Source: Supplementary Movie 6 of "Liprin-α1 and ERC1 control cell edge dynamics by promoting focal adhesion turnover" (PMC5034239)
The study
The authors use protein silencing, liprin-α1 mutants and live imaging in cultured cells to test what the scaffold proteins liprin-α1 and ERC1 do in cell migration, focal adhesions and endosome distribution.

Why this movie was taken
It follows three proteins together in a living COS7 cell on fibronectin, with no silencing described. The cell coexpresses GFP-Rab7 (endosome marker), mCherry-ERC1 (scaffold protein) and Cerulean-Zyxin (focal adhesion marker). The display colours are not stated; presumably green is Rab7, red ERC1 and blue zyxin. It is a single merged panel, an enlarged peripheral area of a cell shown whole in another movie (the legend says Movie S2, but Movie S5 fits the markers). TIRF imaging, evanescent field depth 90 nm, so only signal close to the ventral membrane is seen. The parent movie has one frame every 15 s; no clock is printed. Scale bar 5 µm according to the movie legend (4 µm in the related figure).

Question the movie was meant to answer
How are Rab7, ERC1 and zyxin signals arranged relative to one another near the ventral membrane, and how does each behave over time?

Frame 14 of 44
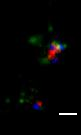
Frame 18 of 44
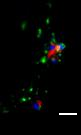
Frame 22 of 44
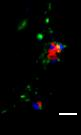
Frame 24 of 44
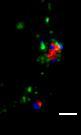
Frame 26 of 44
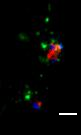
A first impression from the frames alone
The preferred Rab7 contact site moves along one ERC1 patch while individual endosomes turn over. Seen: Rab7 overlaps ERC1 and zyxin at the outer adhesion from about frame 12 to about frame 34, although strips, spots and puncta there keep changing. The plaque then loses Rab7 while its zyxin and ERC1 remain. From frame 38 Rab7 overlaps the flank between the outer and lower adhesions, then the area beside the indented adhesion (41), and by 44 the inner end as well. Inference: the scaffold may offer capture or pause sites whose activity switches, for example as microtubule ends switch between attachment points, rather than being uniformly sticky. Steady chance visits to a crowded region, or one slowly sliding tubular endosome, could look the same.

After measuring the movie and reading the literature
Endosomes shift inward along one shrinking scaffold patch
Beside one patch of the scaffold ERC1 in one living cell, Rab7 endosome signal moved slowly from the outer to the inner part over about eleven minutes while the outer part faded, but nothing here shows that docking sites were switching.

The scaffold ERC1 forms patches beside focal adhesions at the cell edge, and endosomes marked by Rab7 gather there. The first reader saw the Rab7 contact move along one patch and proposed capture sites that switch.

The tests that proposal needs cannot be run: there is no microtubule marker, frames are 15 s apart, and no perturbed cell carries labelled ERC1. There is one patch in one cell. Movie S5 is the same recording, frames 16-29.

The relocation is seen. Rab7 is strong at the outer zyxin adhesion in frames 13-31 and nearly gone from 36; its centre within the ERC1 mask moves about 3 pixels (0.8 micrometres) inward between frames 12-29 and 38-44. Green-channel views confirm the late inner overlap.

Two details fail. Rab7 had already been at the inner adhesion in frames 5-8, left, and returned from 30. And the outer site did not simply remain: zyxin there fell from about 111 to 66 and ERC1 from about 75 to 30-48, part of which may be bleed-through, bleaching or focus. The step at frame 38 coincides with an apparent refocus, though the shift starts earlier.

Is it more than crowded traffic? My first control, a plain disc, suggested not (44% of 94 windows), but it did not match the measurement. With the same moving mask elsewhere, 3 of 27 spaced positions shift as far and none is as persistent. When every position may choose its best moment, 17 of 101 shift as far and none is as persistent; of the 27 brightest, none matches either. The total range is ordinary, and controls overlap and are dimmer. So the relocation is unusually sustained, but this is a single event.

Its cause is open. The inward move accompanies fading of the outer adhesion, so remodelling of the patch is my preferred account, inferred from timing. Over 3.5 minutes Rab7 drifts less on 15 ERC1-rich patches than in 8 ERC1-poor zones (1.12 against 1.74 pixels), giving no sign that contact sites generally move. In the silencing movie Rab7 persists no longer near adhesions than elsewhere at the edge, one cell per condition. The idea that dense ERC1 excludes Rab7 failed: core is below rim in only 8 of 14 patches, and the signals correlate positively in 15 of 15.

The source reports relatively stable ERC1 and mobile Rab7; Fig. 7b shows this patch narrowing with more late overlap. Fig. 8 and Supplementary Fig. S6 add no time course. Nearest other work: ELKS-dependent Rab6 hotspots beside adhesions. What remains new is one measured relocation, cause unknown.

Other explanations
1. Switching capture or pause sites, about 15%. For: about 4.5 min at the outer site, then a sustained shift exceeding bright controls (0 of 27); pattern persistence at lag 8 is 0.47 against 0.12 in the lower crowd. Against: just above the patch it is 0.43; inner site used earlier; outer site itself fades; no dwell data.
2. Chance visits to a crowded zone, about 10%. For: total range ordinary, 10-17% of controls shift as far. Against: persistence.
3. One tubular organelle sliding, about 10%. For: elongated shapes at 30-31 and 42-44. Against: separate puncta at several sites in 36-42. Not excluded at 15 s.
4. Focus/display alone, about 5%. For: refocus at 16 and 38, early red saturation, green-to-blue bleed. Against: the centroid shift begins by frame 28-36, before the step at 38.
5. Dense ERC1 excludes Rab7, which enters as ERC1 thins, about 5% (can combine with the best reading). For: in frames 1-11 rim 41, deep 29; ERC1-Rab7 Spearman rises from about 0.45 to 0.66. Against: gradient inverted by frames 12-22; in S5 core Rab7 is lower than rim in only 8 of 14 measurable patches, and ERC1 and Rab7 correlate positively in space in 15 of 15.

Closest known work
Nearest: PMC5034239 (source, opened), same movie: mobile Rab7 around relatively stable ERC1 platforms. Left over: the measured inward relocation on one patch, and that this patch is not stable.
PMC6605799 (opened in part): Rab6 carriers reach secretion hotspots beside adhesions on microtubules with ELKS/ERC1; selective sites, but Rab6 and no switching within a patch in what I read.
PMC13703789 (opened in part): lysosomes at peripheral adhesions; no ERC1 site shift in passages read.
PMC12718634 (opened in part): ERC1 and microtubule access to adhesions.
PMC6753080 (opened in part): ERC1 condensates, FRAP half-time about 20 s; no Rab7 passage found.
Abstract only: PMC4995097 (KANK1 recruits cortical complexes), PMC7360120 (ELKS1 captures Rab6 cargo).

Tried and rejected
Drift as cause: two zyxin landmarks drift alike (-1.4,-1.6 and -1.2,-1.6 px) and were corrected. Red-to-green bleed: early saturated ERC1 core has green mostly about 10-30. S5 as replicate: same recording, r 0.92-0.94. Rab7 persistence in S7 at lags 2/10/30 s near peripheral adhesions: siLUC 0.76/0.46/0.10, siERC1 0.78/0.51/0.15, siLip 0.69/0.40/0.04, non-adhesion edge equal or higher: no adhesion-specific dwelling seen, one cell per condition. Bleaching alone: parent red falls 4% over frames 16-29, so unlikely then, but untested after frame 29, and the lower patch's ERC1 also falls to about half, so a shared cause remains possible. ERC1 exclusion of Rab7: not supported across S5 patches. My first plain-disc control was not matched to the patch measure; replaced by checks, which went against my reading that the shift was ordinary.

